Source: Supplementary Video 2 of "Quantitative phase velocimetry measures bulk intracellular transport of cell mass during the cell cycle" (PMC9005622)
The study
The authors develop quantitative phase velocimetry (QPV), a label-free method that compares small windows (15 by 15 pixels, about 3.6 µm square) between successive quantitative phase images to compute how dry mass moves inside cultured cells.

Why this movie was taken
It is an example of the method applied to one live, untreated retinal pigment epithelial (RPE-1) cell. The line carries FUCCI cell cycle markers, but no fluorescence is shown. Single panel: the colour image is the quantitative phase image, which reports dry mass; no colour bar is printed, but it appears to run from blue (low) through pale to red (high). Black arrows are the computed local velocities, with direction and length showing direction and speed (key arrow 1 µm/min, lower left). 120X magnification, 37 °C, one image per minute; the printed clock runs from 1 to 29 min. Scale bar 10 µm. Small icons at the top of some frames are software toolbar artefacts.

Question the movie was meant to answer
How does dry mass move in different parts of the cell, in direction and speed, and how does this compare with the movement of the cell as a whole?

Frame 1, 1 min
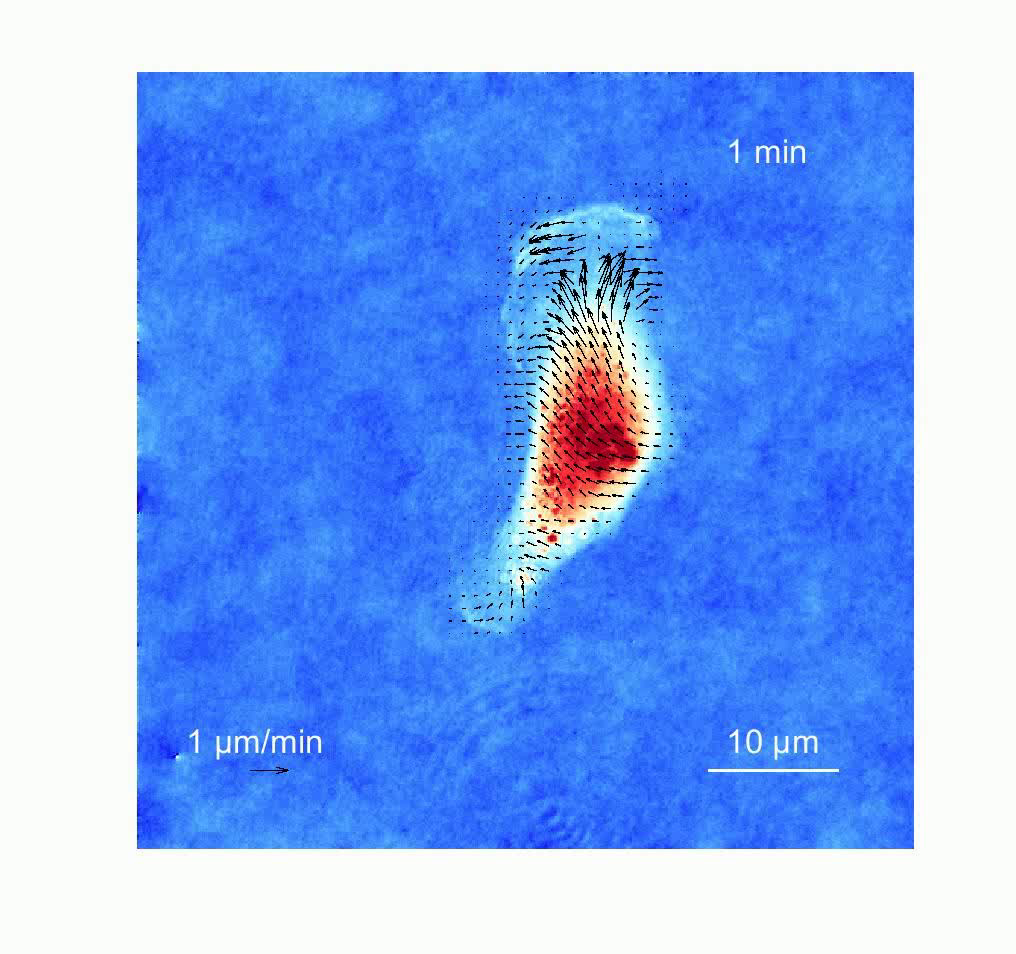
This RPE-1 cell, an epithelial cell crawling alone on its substrate, appears polarized for migration. A broad, thin lamella with a curved rim leads, the thick body follows, and a narrow tail trails. Phase reports dry mass per area, mostly protein with some lipid and nucleic acid, so the body stands out because it is both thick and rich in material. It probably holds the nucleus, which is unlabelled here, and the small dense granules along its flank and in the tail are probably vesicles or lipid droplets. The cell is bowed, with a concave flank and a convex flank that carries a dense granular rear corner. It is about 67 µm long, taking the scale of the companion video of this cell; the printed 10 µm bar spans roughly twice its label.

In crawling cells generally, actin polymerization pushes the front out, adhesions grip, and myosin contraction pulls the body and rear forward. Cytoplasm and organelles are carried along while motors and diffusion also move them. The experiment asks how far local mass transport departs from this whole-cell motion; each frame's arrows describe the shift into the following minute.

The body moves coherently toward the front and the concave flank, at roughly 0.4 µm/min. Mass fans out at about 1 µm/min or more where the body meets the lamella, and sweeps sideways along one part of the leading edge. The tail's slower vectors point mostly sideways, with a few forward or inward, so early retraction is only a possibility.

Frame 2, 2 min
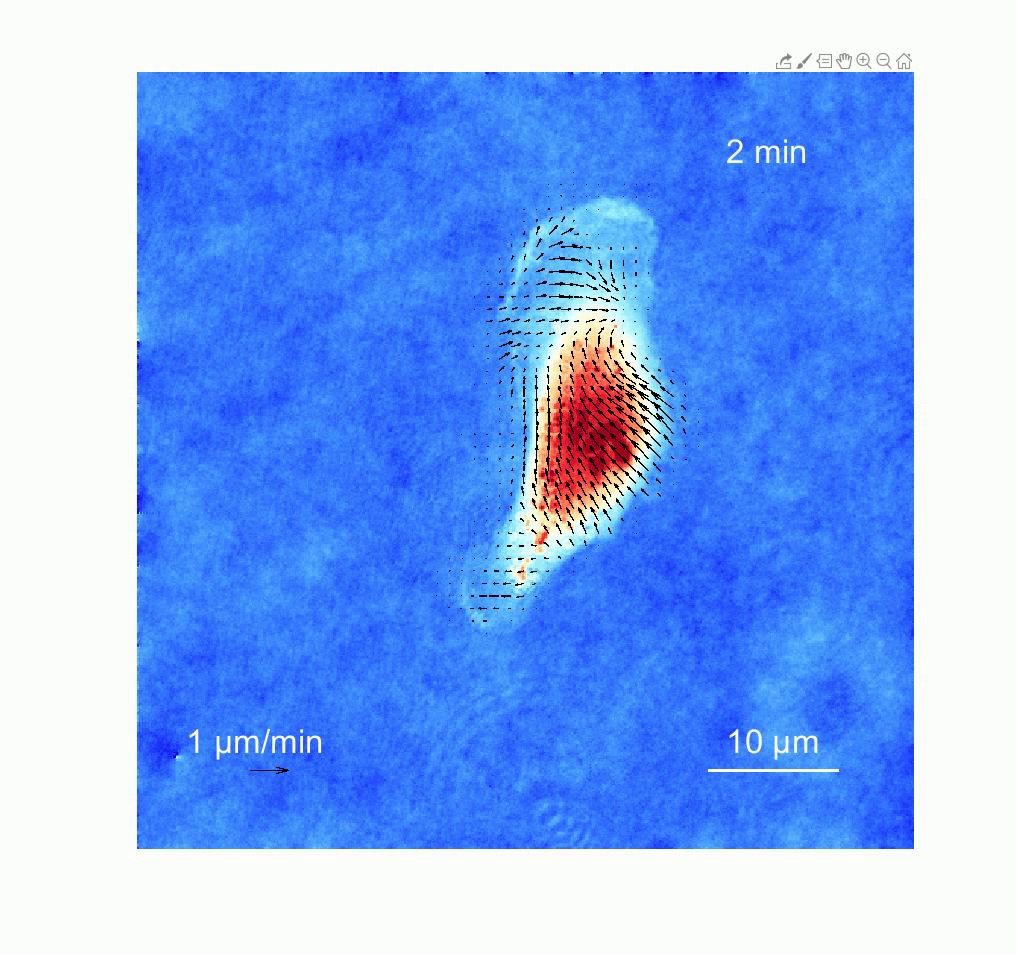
The body keeps moving mass forward and toward the concave flank, while the lamella ahead of it changes regime. Since 1 min the body has shifted about 0.3 µm forward and 0.2 µm sideways, close to its arrows, so this flow is mostly the dense body being hauled along, probably by actomyosin contraction. The convex flank now carries the fastest vectors, about 1 µm/min, directed inward and forward, as local cortical contraction would produce, though its margin has not yet visibly drawn in.

In the lamella, the outward fan has given way to flow across the sheet and partly back toward the body. The sides of the sheet keep their width, yet the front rim has pushed out by roughly 1 µm. The rim can therefore advance without matching flow behind it, and the cross-flow may be ruffle material folding inward. Thin lamella carries little phase texture, so its exact speeds are less certain.

The tail tip barely moves and its vectors are now mostly sideways, so my suggestion of early tail retraction is not supported yet.

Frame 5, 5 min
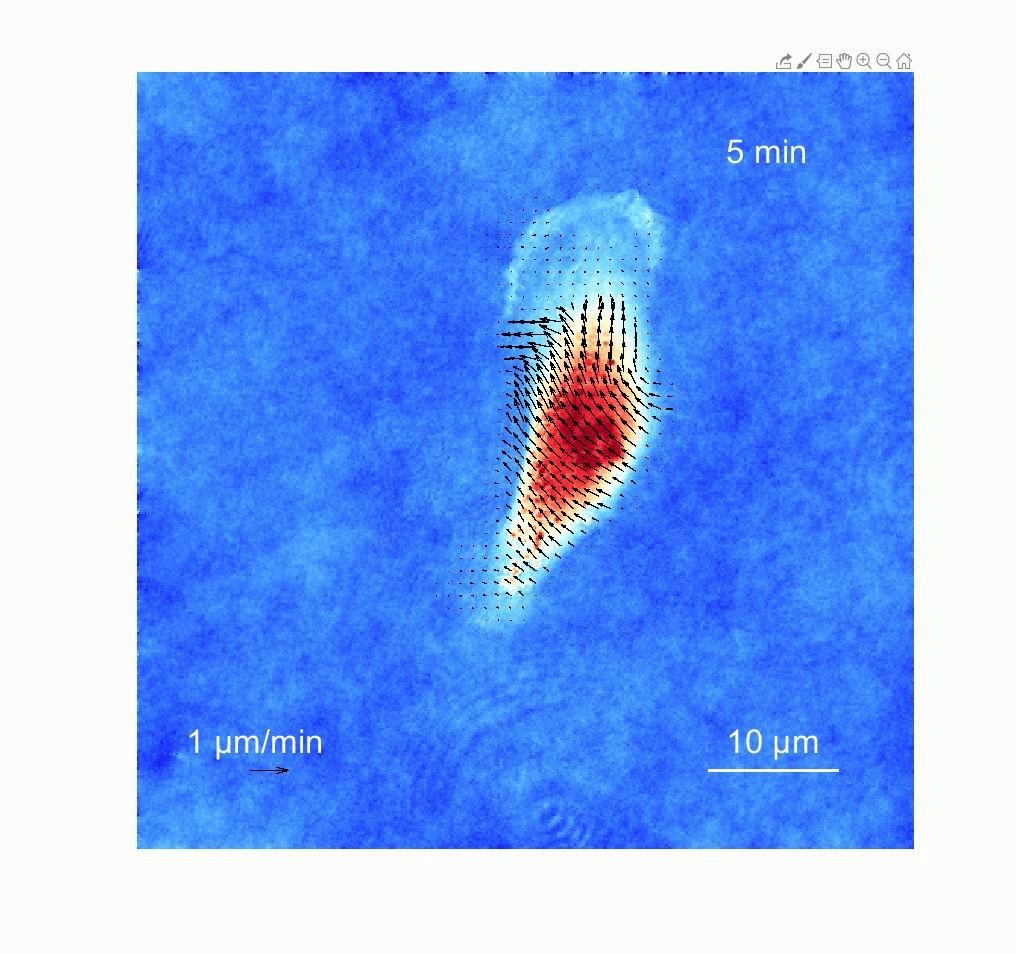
The cell swings its dense body sideways toward the concave flank and then back to a diagonal course. Between 3 and 4 min the flow turns from forward-and-sideways to nearly pure sideways, with the rear briefly deflected toward the tail; by 5 min it is diagonally forward again. The convex flank has flattened inward by nearly 2 µm while mass fills the concave side near the tail. The body is therefore reshaping as it moves, so my "hauled along" description was too simple. Uneven cortical contraction, probably with shifting adhesions, could do this.

The leading edge works on its own schedule. At 4 min its corner on the convex side flows outward at about 1 µm/min, then projects further and carries more mass, as a local actin-driven protrusion or ruffle would. By 5 min most of the lamella is quiet, while mass again fans from the body into its base at about 1 µm/min.

The tail tip stays nearly fixed, probably still adhered, but the body has shifted about 1 µm forward and 1.3 µm sideways since 1 min, as its arrows predict. Much of this brisk flow is thus the body's own displacement, stretching it away from the tail.

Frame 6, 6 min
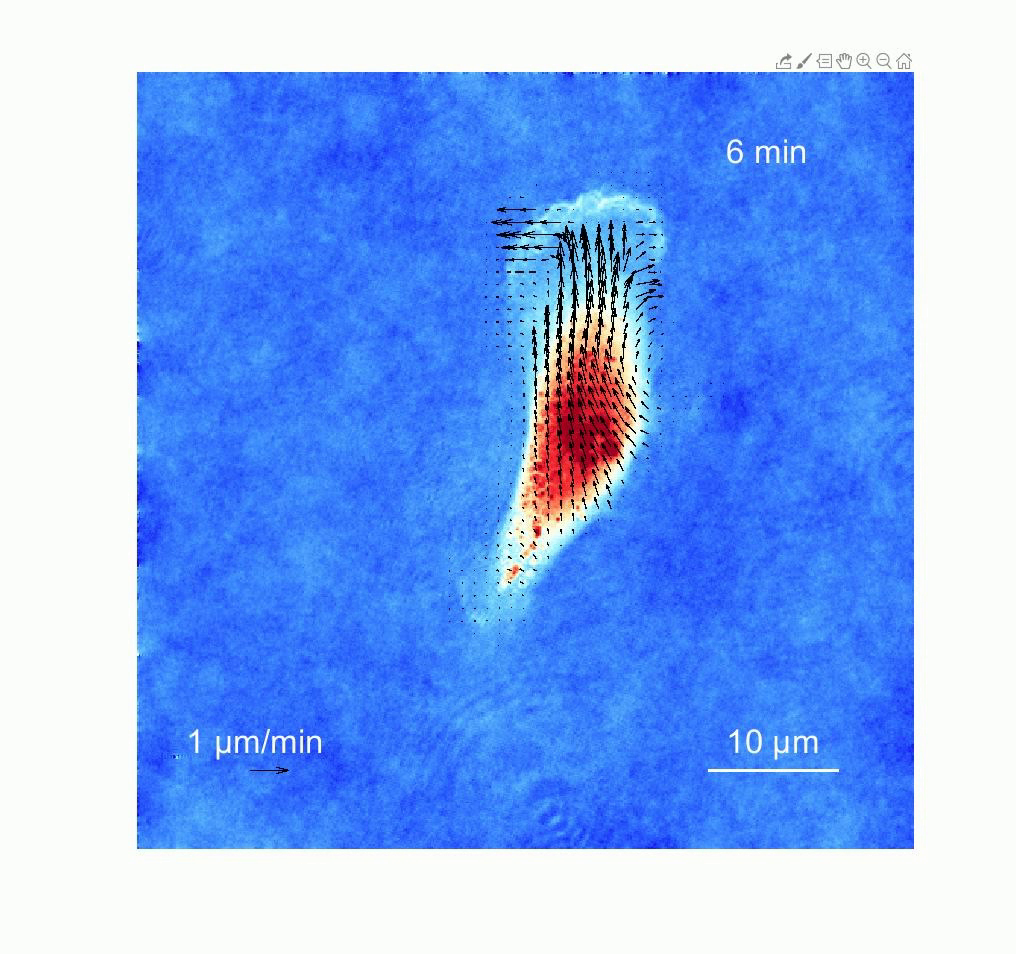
The cell has turned its internal flow forward, so mass now streams along the body axis into the lamella. Speed rises from almost nothing in the tail, through about half a micrometre per minute in the body, to about 1 µm/min or more in the central lamella. That gradient suggests contraction or pressure in the body pushing cytoplasm into the more compliant front, though forward pulling is also possible.

Near the leading edge the stream splits toward both sides, yet the front rim hardly advances. The projecting corner flattens, and a brighter, irregular band forms along the middle of the rim, meaning more mass per area there. This is probably a ruffle, with membrane and actin folding up rather than extending. In so thin a sheet, the speeds remain less certain.

The tail tip stays put while the body moves on by about half a micrometre in the last minute, so the cell is lengthening between a fixed rear and a moving body.

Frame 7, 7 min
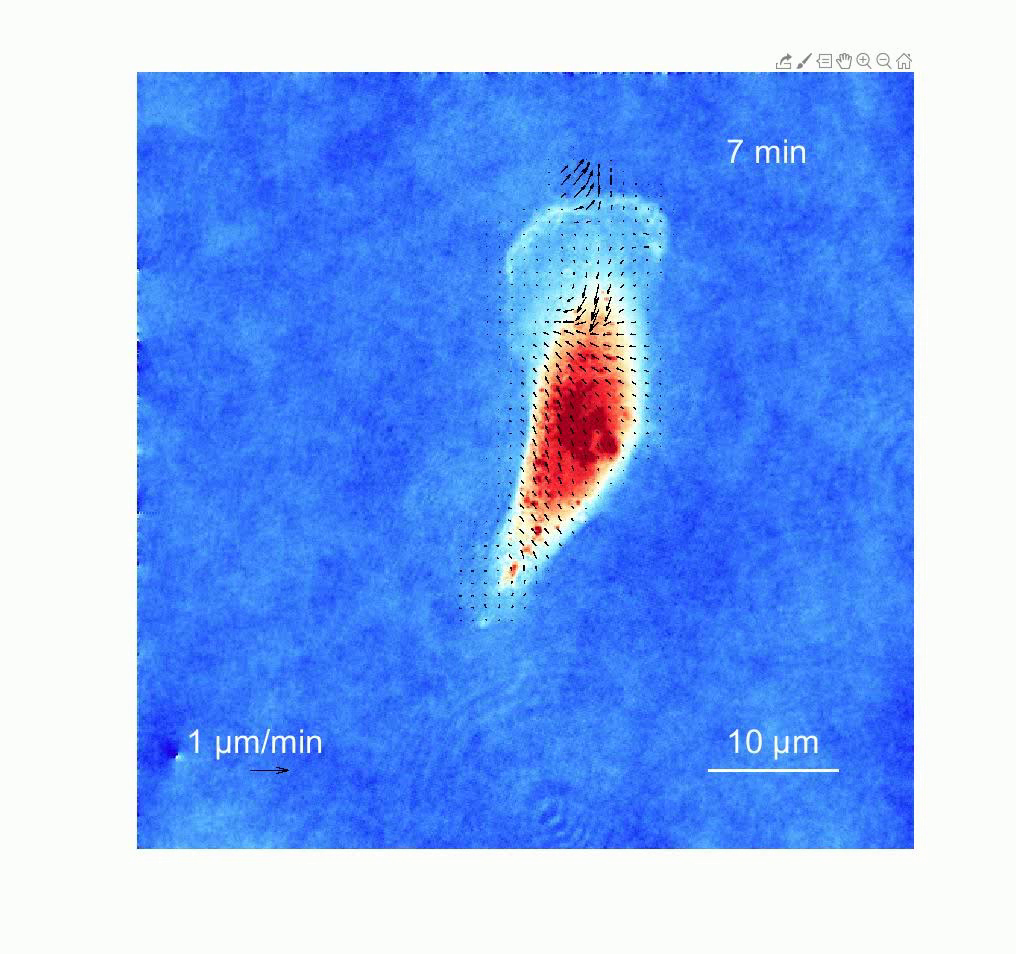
The cell's forward surge has subsided, and mass now moves through the body at only about 0.2–0.3 µm/min, drifting diagonally forward. The body has moved about half a micrometre since 6 min and its front edge has spread 1–2 µm farther into the lamella, so the surge did deliver material there. At this junction the flow now points rearward at up to about 0.8 µm/min, meeting the advancing body mass. Actin retrograde flow or elastic recoil could produce such a reversal, but vesicles moving back along microtubules could also contribute.

The ruffle-like band has relaxed into a thinner, smoother rim without clear forward advance, suggesting that the folded membrane and actin spread out or disassembled. The fast sideways split at 6 min looks doubtful, since the margin barely moved; strong vectors ahead of the cell are likewise probably tracking errors.

The tail tip holds its position while the tail narrows slightly. Local transport can therefore reverse within a minute even though, since 1 min, both body and rim have moved forward by about 2 µm.

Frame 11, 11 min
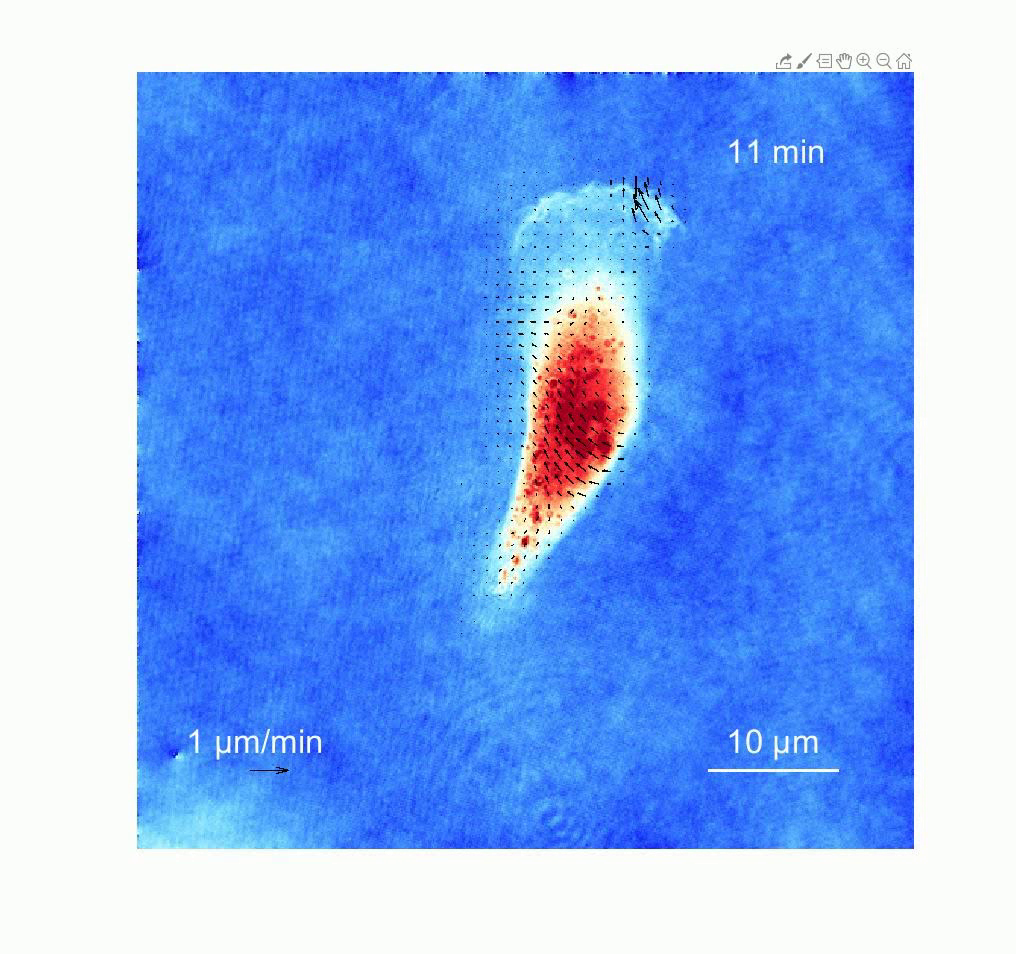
The cell resumes its forward drive in uneven steps, with different regions moving at different times. At 8 min mass fans from the front of the body into the lamella at about 1 µm/min. The rear half surges at nearly that speed at 9 min, then at 10 min the front half streams again and turns toward the concave flank. By 11 min most flow has faded, leaving a slower diagonal drift from the rear flank, which has drawn inward and rounded. Because the front moved before the rear, simple squeezing from behind seems insufficient; probably front traction and actomyosin contraction alternate.

These steps add up: the body has moved about 1 µm forward since 7 min, close to what its arrows predict. The front rim has advanced by nearly 2 µm, and the corner on the convex side projects in a point, as actin-driven protrusion would. Flow there reverses each minute, so ruffling or tracking error is likely.

The tail tip and its granules barely move, so the cell is stretching as its front and body advance. The 7 min reversal was too brief for steady retrograde flow; recoil or mistracking fits better.

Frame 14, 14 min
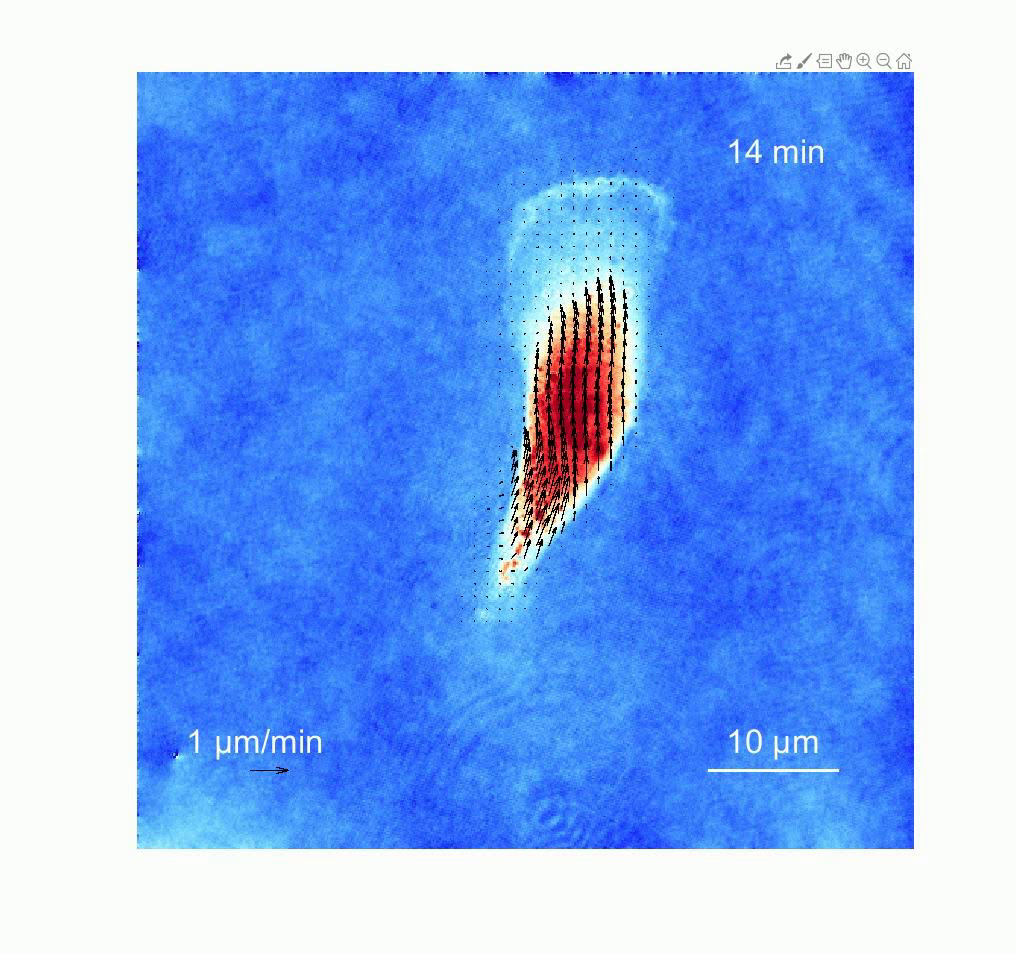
The cell now launches its most coherent forward surge so far, and this time the rear takes part. At 12 min only the body's core streams forward, while its front veers toward the convex flank, against the usual drift. By 13 min the body flows diagonally forward and the tail's neck moves at nearly 1 µm/min. At 14 min neck and body stream together along the cell axis at about 1 µm/min or more.

This spread is consistent with actomyosin contraction in the rear pulling or squeezing material forward, although traction from the front could also move the body as a unit. Granules in the neck shift slightly forward, but the tail tip stays put, probably still adhered. The dense body has moved forward about 0.8 µm since 11 min, in line with the modest flow of 11–13 min; the stronger flow now shown has not yet had time to show as displacement.

The lamella is nearly still, arguing against a whole-field shift, yet its rim has edged forward by about 1 µm. Its projecting corner has rounded off and a brief thickening at the opposite corner has thinned, as ruffles would when they fold down or disassemble.

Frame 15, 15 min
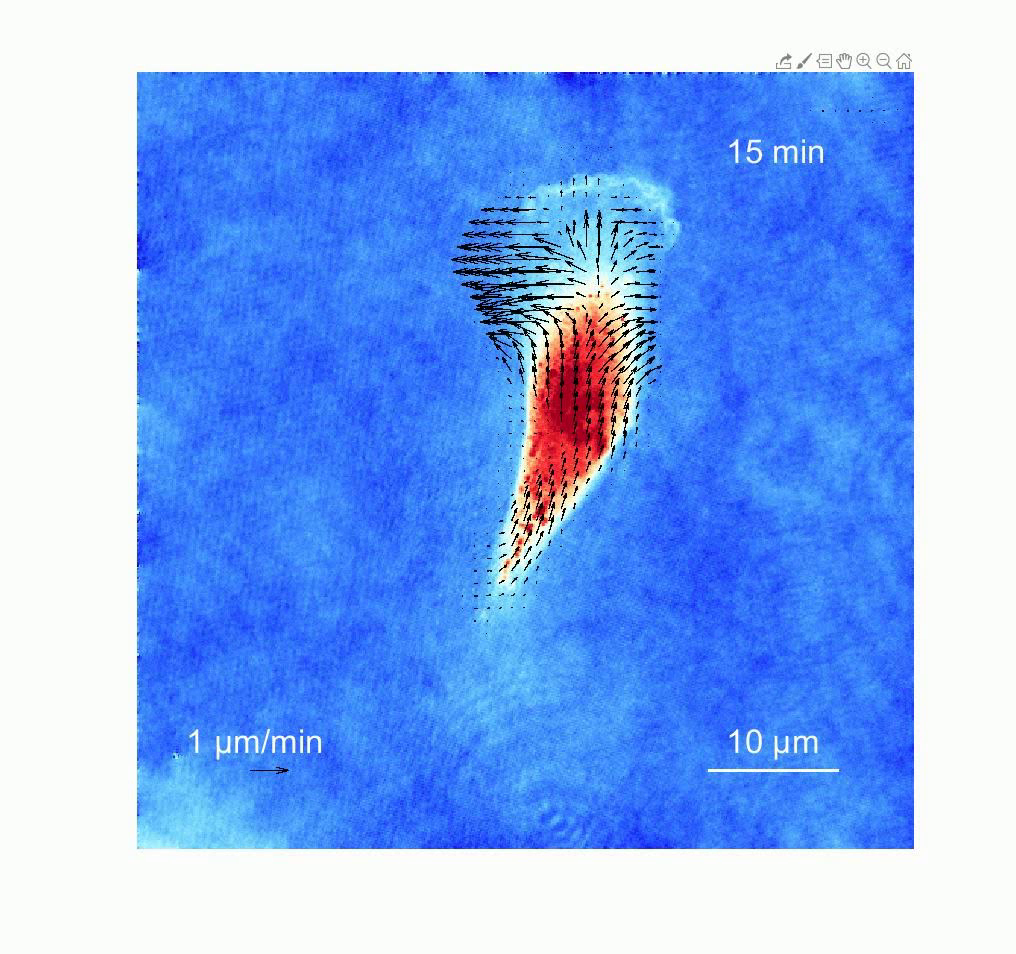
The cell's forward surge breaks up: the body slows to roughly half a micrometre per minute, and flow now fans out ahead of it into the lamella. A contracting rear driving cytoplasm into a broad, thin front could produce such spreading. The strong flow at 14 min did move the cell: the body has gone forward about 0.75 µm in one minute and the rear about 1 µm, while the body's front edge gained roughly half to one micrometre. The arrows overstated the body's step by perhaps a third.

The fastest sideways flow, about 2 µm/min, lies on the concave side of the lamella and runs beyond the cell. I would treat most of it as tracking error in a sheet with little texture.

The opposite front corner changes more convincingly, bulging slightly and carrying a thick, irregular band, probably an actin-driven ruffle re-forming. Neck material moves forward while the tail tip holds, consistent with stretching against a persistent rear adhesion.

